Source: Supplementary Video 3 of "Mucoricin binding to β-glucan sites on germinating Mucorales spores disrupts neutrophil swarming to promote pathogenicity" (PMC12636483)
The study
The authors examine how neutrophils respond to Mucorales, the fungi that cause mucormycosis, using mouse lung infection and live imaging of isolated neutrophils with spores. One interest is neutrophil swarming, the coordinated clustering of neutrophils around a target; another is mucoricin, a toxin made by these fungi.

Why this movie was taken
To compare mouse bone marrow neutrophils given one of three targets. After a title card, three panels run side by side: left, live swollen Rhizopus delemar spores of the control strain (empty RNAi); middle, live swollen spores of a strain with mucoricin knocked down by RNAi; right, large purified particles of β-glucan, a fungal cell wall polysaccharide. White/grey is CFW (calcofluor white), used to label fungal cells; magenta is DRAQ5, a nuclear dye. White outlines are drawn on the images; they probably mark the cluster area measured in the matching figure, but no label says so. Spinning-disk confocal; the printed clock reads 140 min in the last frame. Frame interval not stated; no scale bar seen in the frames supplied.

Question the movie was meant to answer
How do neutrophils arrange themselves around each target over time, and does this differ between the three conditions?

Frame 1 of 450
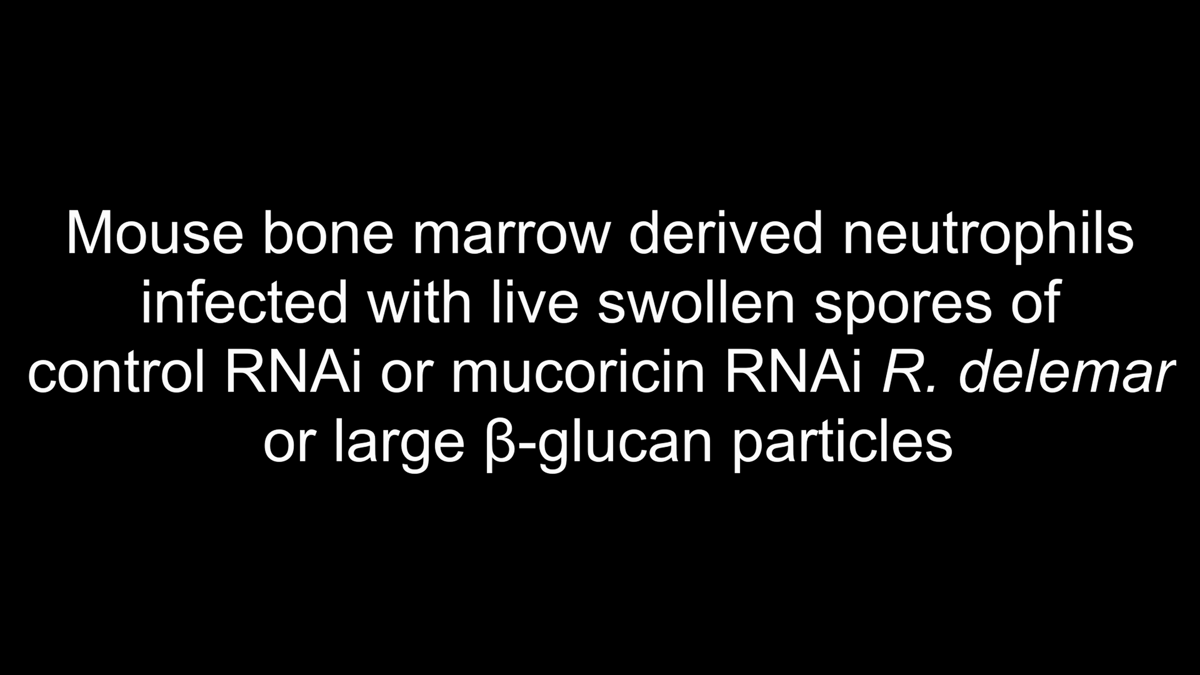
Neutrophils are fast-crawling phagocytes that can attack as a group. In other settings, the first cells to engage a target too large or too dangerous for one cell release leukotriene B4 and chemokines such as CXCL2, and neighbours follow those gradients, relay the signal and pack into a swarm that walls the target off. Here mouse bone marrow neutrophils, tracked by DRAQ5 in their nuclei, meet one of three targets. Live swollen *Rhizopus delemar* spores have broken dormancy and are remodelling their walls before germination; CFW labels the chitin-rich wall. Mucoricin, their ricin-like toxin, is known to inactivate ribosomes and damage host cells, so the knockdown strain asks whether the toxin shapes clustering, perhaps by harming neutrophils or by changing the signals they release. Large β-glucan particles cannot grow or make toxin, but their polysaccharide can engage Dectin-1 and CR3, and their size should frustrate engulfment, so they probably serve as a swarm-inducing reference.

The movie has not yet shown any cells: this frame is a title card naming the neutrophils and the three targets. The starting spread of the neutrophils, and whether any have already touched a target, therefore remain unknown.

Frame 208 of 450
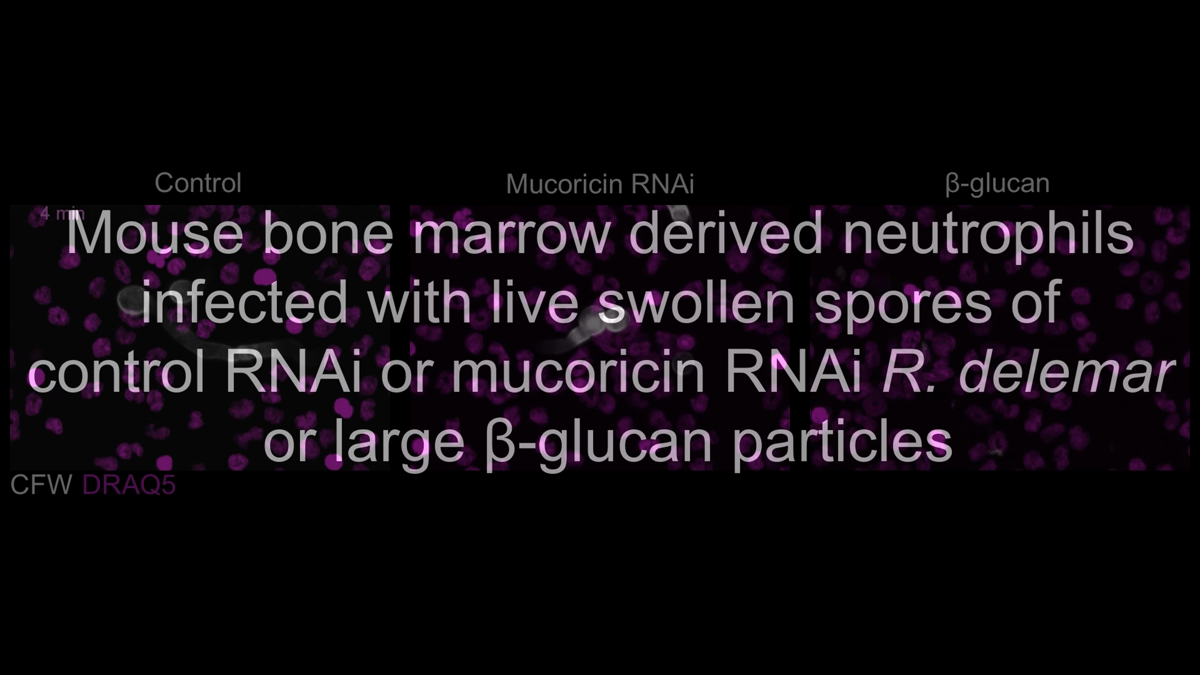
By 4 min neutrophils are already gathering on two of the three targets, so this is not a pre-swarm baseline for all of them. At 0 min DRAQ5 shows roughly 80 to 90 nuclei in each field, many ring-shaped or lobed as is typical of mouse neutrophils, so the conditions start with similar cell numbers. As far as the fading title allows, neutrophils on β-glucan already crowd round a speckled, CFW-faint core at 0 min and still do at 4 min, so contact may have begun before the clock. On the knockdown, cells are spread at 0 min but form a loose pack against one side of a spore pair by 4 min. Control neutrophils stay scattered.

The fungi are further along than my first note implied: in both strains CFW outlines round spore bodies with germ tubes, so polarized wall growth has begun. The control field holds two germlings, one with a long hypha and one shorter. A hypha is too long for one neutrophil to engulf, which in other systems favours swarming. A few nuclei are smooth, compact and brighter, perhaps dying neutrophils or other marrow cells; because they are present this early, they cannot be credited to mucoricin.

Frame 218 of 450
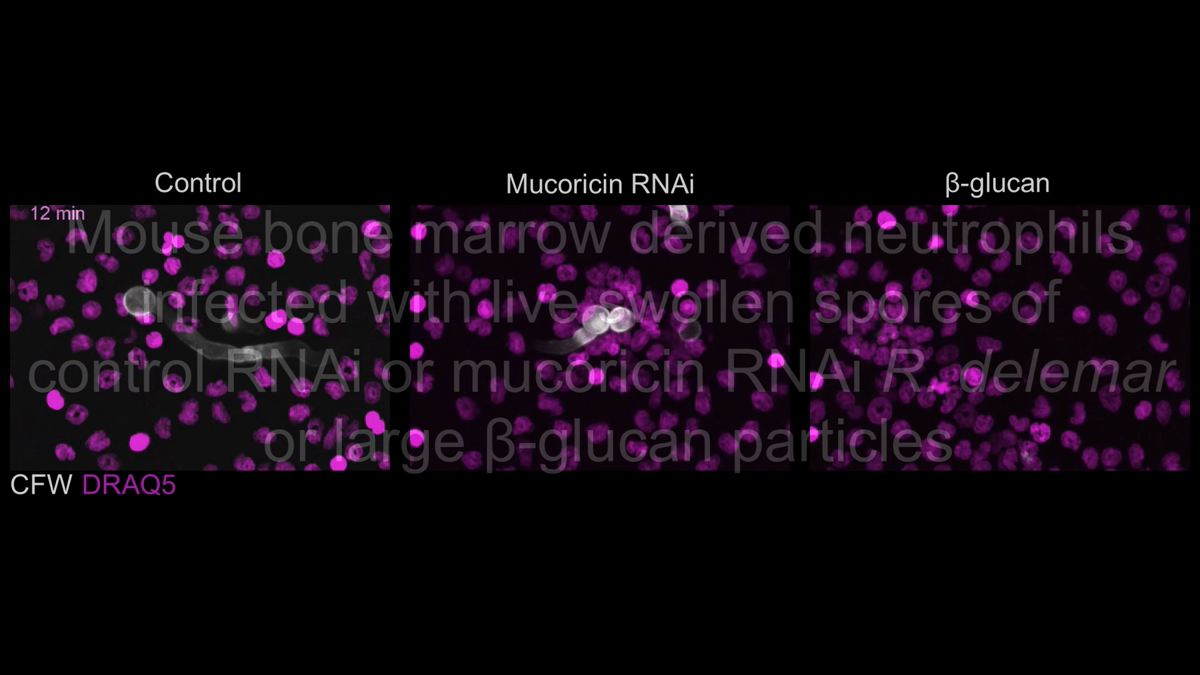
Neutrophils are closing around the mucoricin-knockdown germling: between 4 and 12 min, the loose pack on one side of its spore bodies becomes a dense, overlapping pack around them, and nuclei fill about 80% of the zone beside the pair instead of about 60%. This steady increase fits directed recruitment rather than chance contact. Crawling neutrophils can cover tens of micrometres in this time. A fast lipid relay such as leukotriene B4, made by enzymes the cells already hold, would fit better than newly synthesized chemokines, though neither is measured here. The pack sits around the spore bodies more than along the germ tube, perhaps because wall ligands are more exposed there.

On β-glucan, the existing cluster loosens at 8 min, when its CFW core leaves the imaged plane, and regroups around that core by 12 min, so glucan alone draws a turning-over crowd without any live fungus. Control neutrophils stay scattered beside two germlings, with nuclei filling under a third of the zone around the main spore. Similar numbers of cells were available in each field, so scarcity does not easily explain the gap. Mucoricin might be suppressing the relay, but there is only one field per condition.

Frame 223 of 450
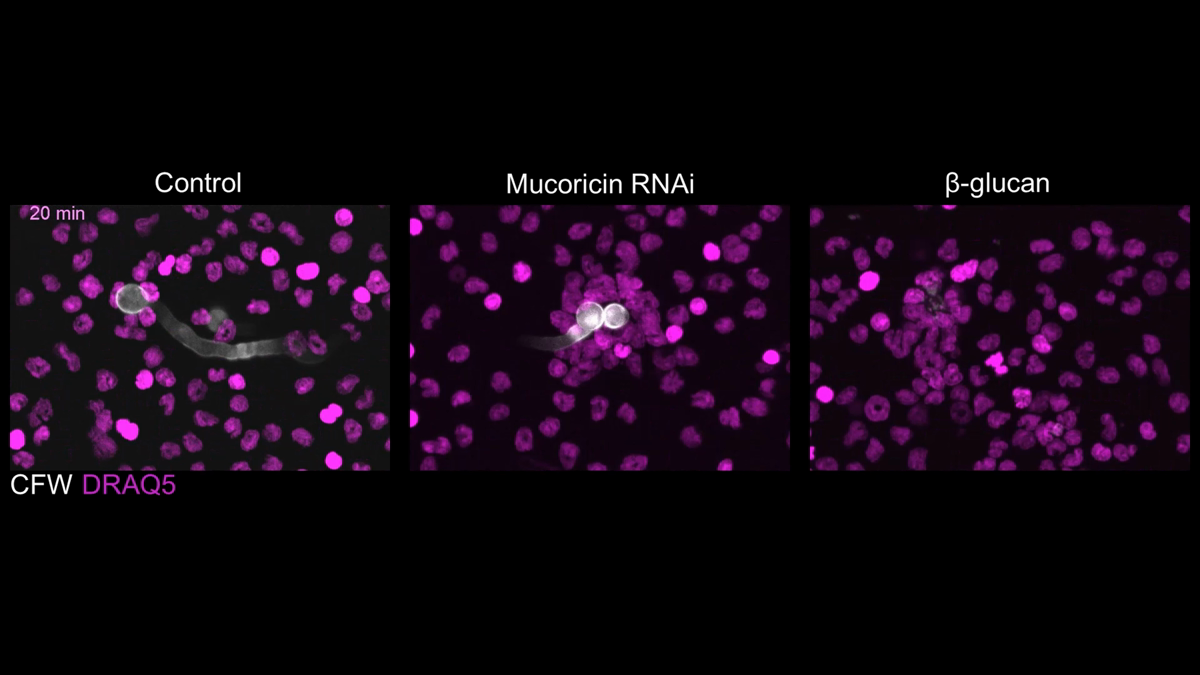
Neutrophils are consolidating two swarms while the control hypha still fails to trigger one. Around the knockdown germling they have packed several cells deep on all sides of the paired spore bodies, leaving the germ tube largely bare. Cells beyond the first layer cannot easily touch the wall, which suggests that neutrophils are now attracting one another, probably through leukotriene B4.

The β-glucan crowd has tightened into a rosette around a speckled, CFW-faint core, and a second group has assembled around faint CFW flecks elsewhere. Wall polysaccharide therefore seems sufficient to start clustering, without fungal growth, plausibly through Dectin-1 or CR3.

In the control, a few nuclei now press around the spore and lie along the far end of the hypha, yet no pack builds. If these are true contacts, the block may lie in relaying the signal rather than finding the target; mucoricin could act there, but this is untested. The spore and hypha missing near the knockdown swarm may simply have left the imaged field or plane, so their loss does not show killing.

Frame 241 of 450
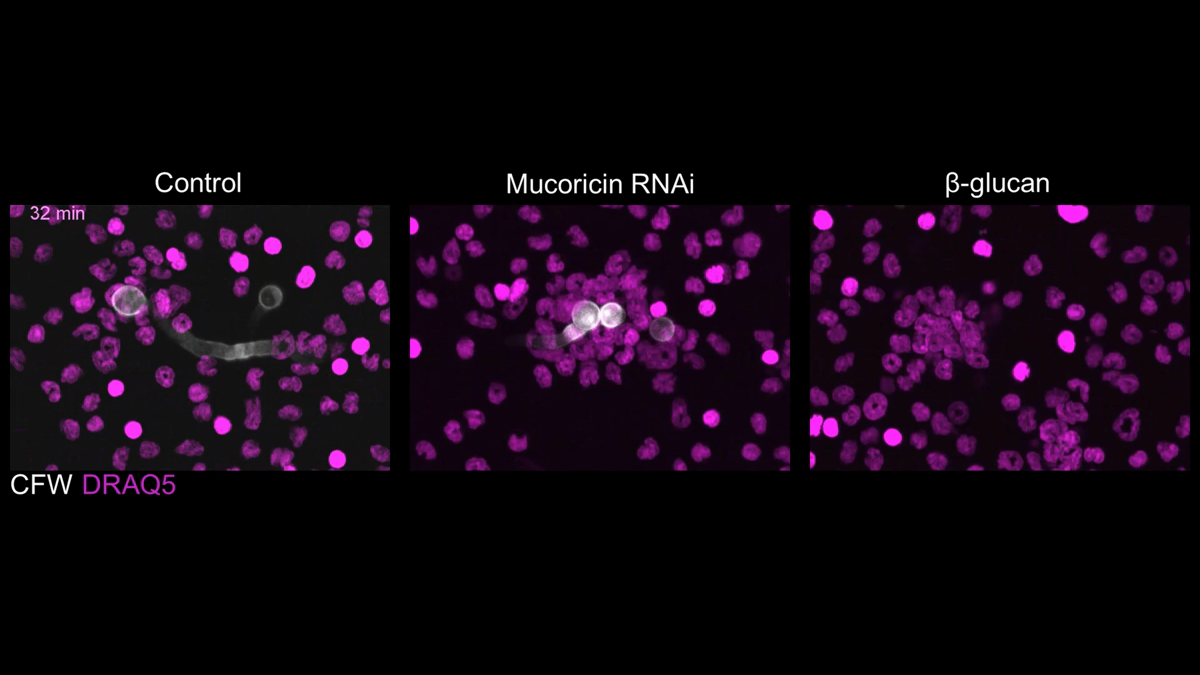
Neutrophils now differ in how well they hold a swarm, not just in whether they start one. Around the control spore they briefly gather beside the germ tube base at 24 to 28 min, but by 32 min the group has loosened to a few contacts, with others along the far hypha. This softens my earlier idea of a blocked relay: recruitment can begin, and amplification or retention may be what fails, with mucoricin one untested cause.

The knockdown swarm keeps growing. A spore that comes into view beside it at 28 min lies at its edge by 32 min, closer to the pair, perhaps pulled in by neutrophils, and cells now overlap the once-bare germ tube. The sparse zone on one side would fit recruitment from nearby. In the control, the second germling, present since the start, has shifted away from the hypha and back into focus, its tube trailing out of plane, but gathers no pack.

The β-glucan rosette loosens at 28 min and is compact again by 32 min, so its cells are still exchanging places. Its CFW-faint core is no longer visible, probably covered or out of plane; clearance is not shown.

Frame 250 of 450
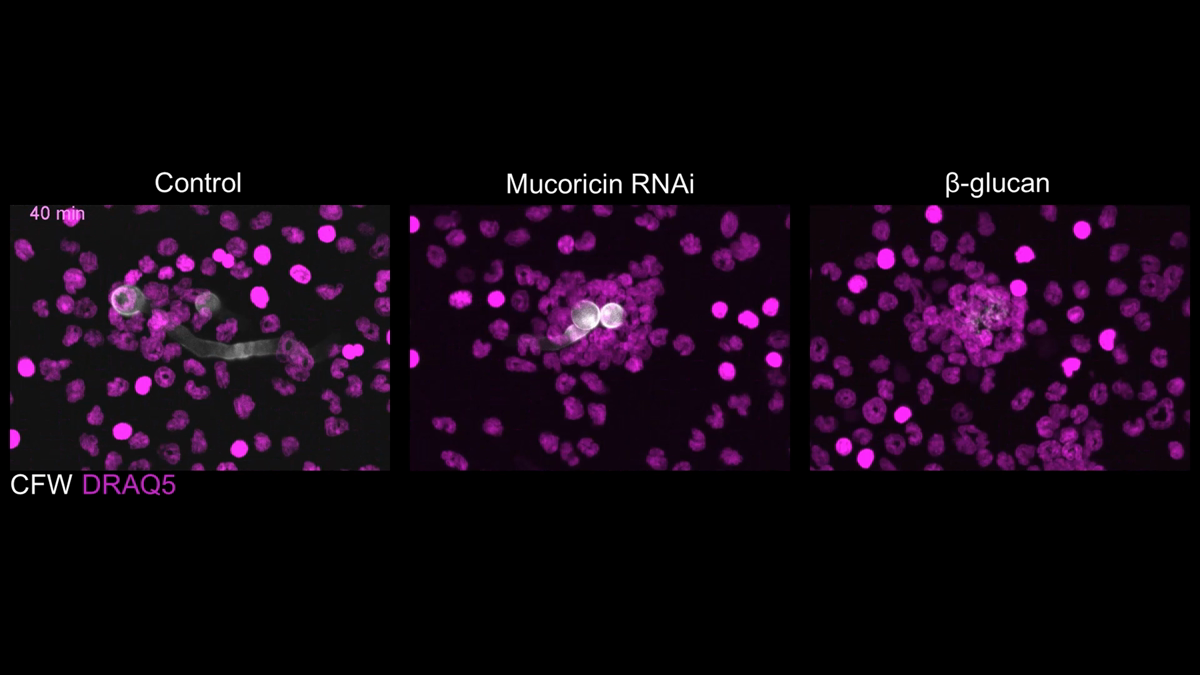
Neutrophils are now gathering around the control germling again, so the loosening at 32 min was a pause rather than outright failure. Between 32 and 40 min they collect beside the main spore and toward the second germling, which now lies much closer. That germling has shifted to and fro between the main spore and the open field since the start, so its approach shows loose attachment and jostling better than capture. A smaller knot forms at the far end of the hypha. The group is still looser than the knockdown swarm, so any brake from mucoricin looks partial or delayed.

The knockdown swarm holds its dense pack with little net growth, perhaps because nearby cells have been used up. Its edge spore sits slightly farther out at 36 min and is gone by 40 min, which weakens my idea that neutrophils were pulling it in.

Around β-glucan, the speckled CFW core reappears inside an enlarged, tighter rosette, so the particle was hidden, not cleared. One nucleus at the rim is drawn into strands, probably a crawling neutrophil deforming; chromatin release is possible but unproven.

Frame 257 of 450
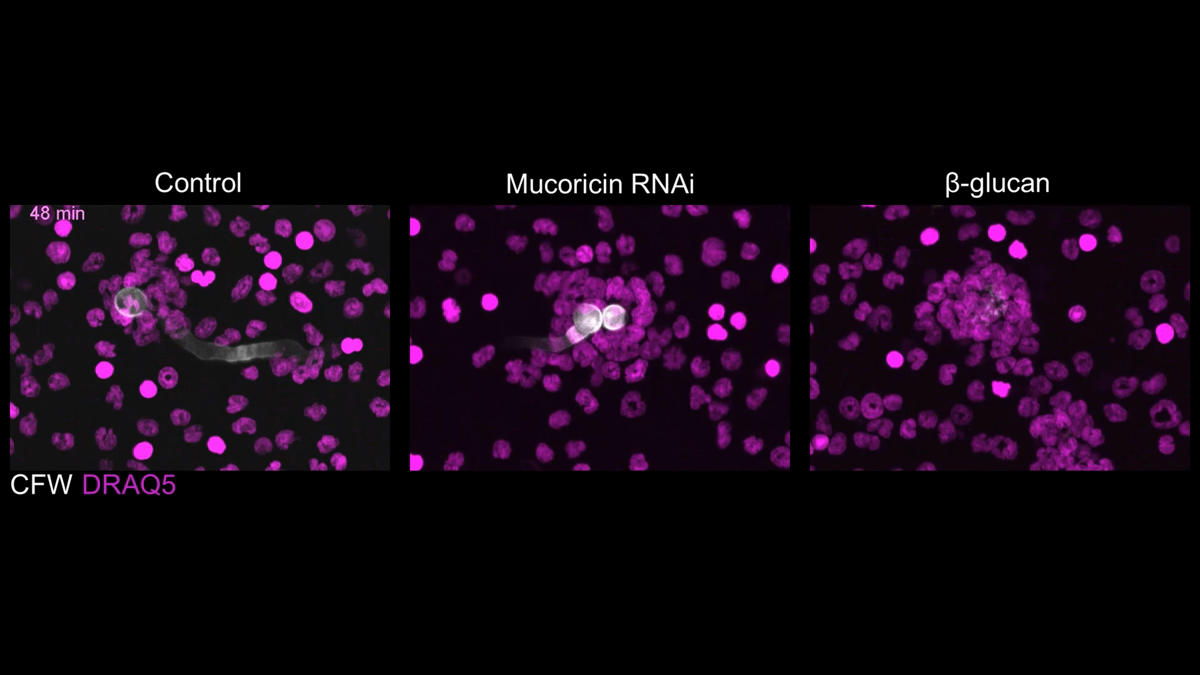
Neutrophils around the control germling are now holding on to the spore body, so this round of recruitment has consolidated. Between 40 and 48 min they contract from a loose band into a compact cap on one side of the spore, while much of the hypha's middle stays bare and only a small group sits at its far end. The second germling lies well away again at 44 min and is out of view by 48 min, so the cap does not depend on it and it was being jostled rather than captured.

The β-glucan rosette becomes rounder and its speckled core is again partly covered, suggesting that neutrophils are crawling over the particle and adhering to one another. The second group nearby also persists. Bright, compact nuclei mostly stay outside the rosette, which fits dead or unresponsive cells.

The knockdown swarm barely grows. Its germ tube shows farther beyond the pack; hyphal growth is possible, but so is a change in focus or cell cover, so fungal control cannot be judged.

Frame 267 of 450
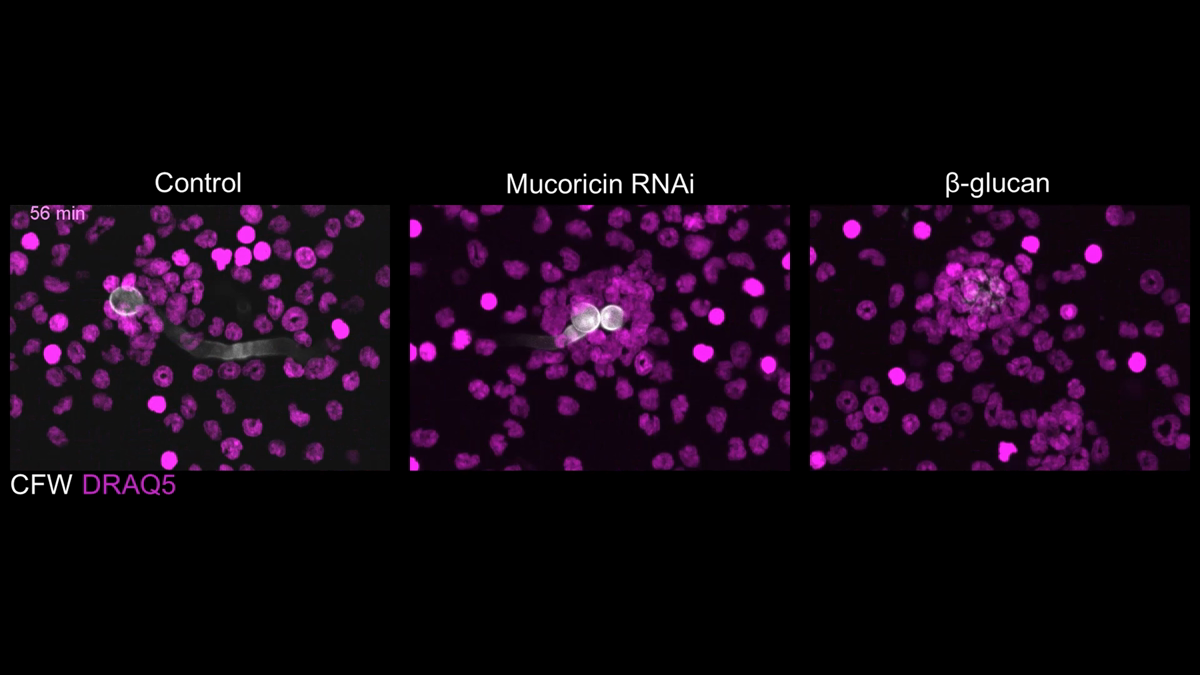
Neutrophils around the control germling pack more tightly by 52 min and then partly reopen. They first close into a dense cap over the spore and germ tube base; by 56 min its outer cells are more loosely spaced, but the packed area is no smaller than at 48 min and a ring of cells stays against the spore. The knot at the far end of the hypha breaks up. Nuclei there change places and mostly remain lobed or ring-shaped, so these cells seem to be moving off rather than dying. Retention therefore looks weakest away from the spore wall, which could reflect weak relay or adhesion; a role for mucoricin remains a guess.

The knockdown swarm keeps its dense pack. Many neutrophils now occupy the once sparse zone beside it without joining, so local depletion, which I suggested, explains its plateau poorly. Its attractant signal may be fading, or desensitization of chemoattractant receptors, known to limit swarms elsewhere (PMC8648768), may be stopping recruitment.

The β-glucan rosette stays packed around its speckled core, while the second group thins slightly, so retention also varies without toxin.

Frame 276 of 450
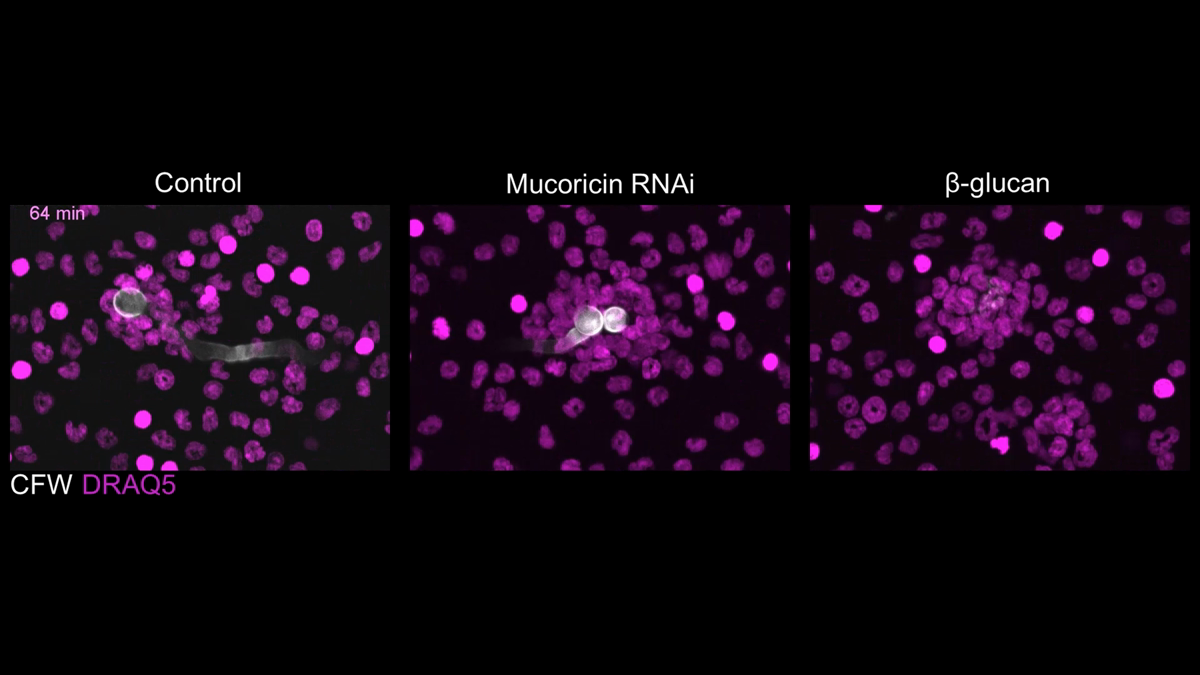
Neutrophils around the control germling loosen a little more at 60 min and close up again by 64 min, so their group is fluctuating rather than dissolving. By 64 min they form an overlapping band from the spore to the germ tube bend, while the hypha's middle stays mostly bare. At 60 min many nuclei flanked the hypha, but fewer remain there now, suggesting that brief wall contact alone does not hold them. Varying attractant or weak adhesion could explain this; mucoricin's role remains untested.

The knockdown swarm keeps its place around the spore pair, but its margin spreads and individual nuclei become easier to separate. The cells are probably still exchanging places or moving outward, rather than being locked into a static wall.

The β-glucan rosette also loosens slightly around its speckled core, while the second group becomes compact again, correcting any impression that it was dispersing. Turnover is therefore common to all three targets, and the control differs mainly in how densely and persistently cells pack.

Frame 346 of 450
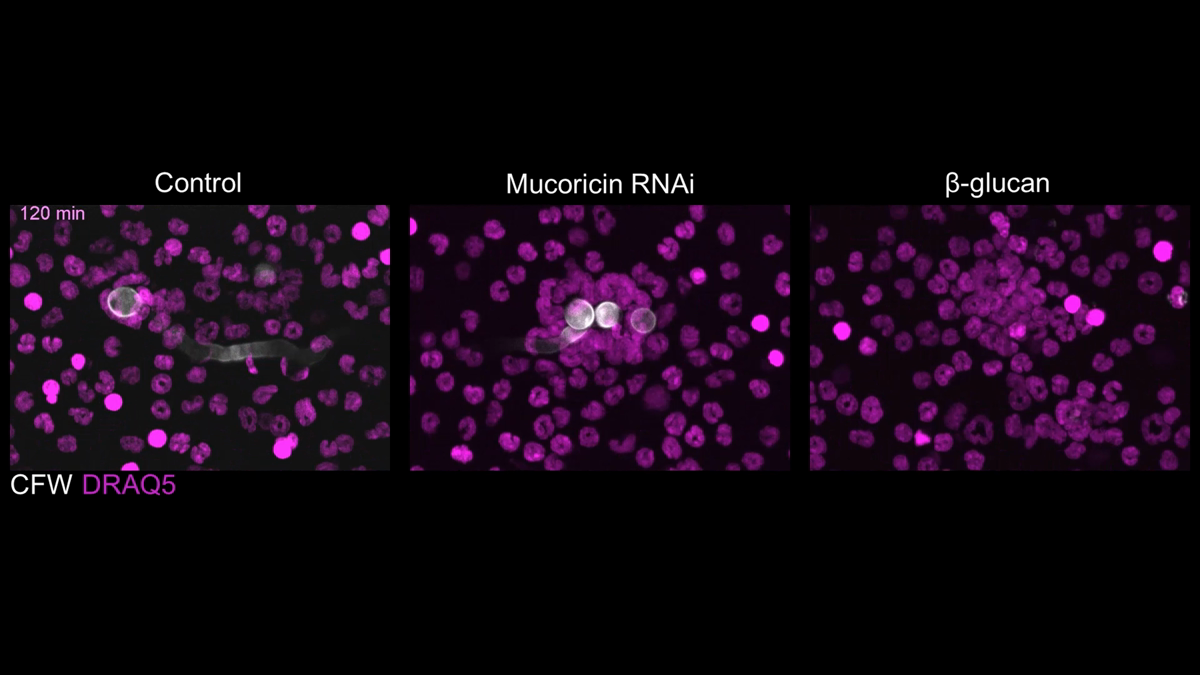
Control neutrophils hold a pack from 68 to 88 min, then shed its outer cells and keep mainly the spore. The pack, over the spore and germ tube base, covers about a third of the area the knockdown swarm packs. After a brief regrouping at 96 min it falls to about half its earlier size, leaving a snug collar against the spore. Cells remain plentiful nearby, so cohesion seems to fail rather than supply. From 104 min a few nuclei on the hypha are bent into thin crescents against its wall, so single cells can still attach firmly. Bright, compact nuclei have not multiplied, but that does not exclude killing: in the study's movie of swollen *R. delemar* spores, neutrophils beside the fungus take up the dead-cell dye Sytox without turning bright and compact.

The knockdown swarm stays dense and takes in another spore: it appears at the swarm's edge at 100 min and, after a small outward step, shifts inward until it lies beside the pair, with neutrophils packed around it, reviving the idea that crawling cells drag spores in.

The β-glucan rosette remains large, its speckled core hidden by 76 min, while the second group loosens and regroups. A CFW-bright fragment enters at the field's edge and overlaps one neutrophil's nucleus from 104 min.

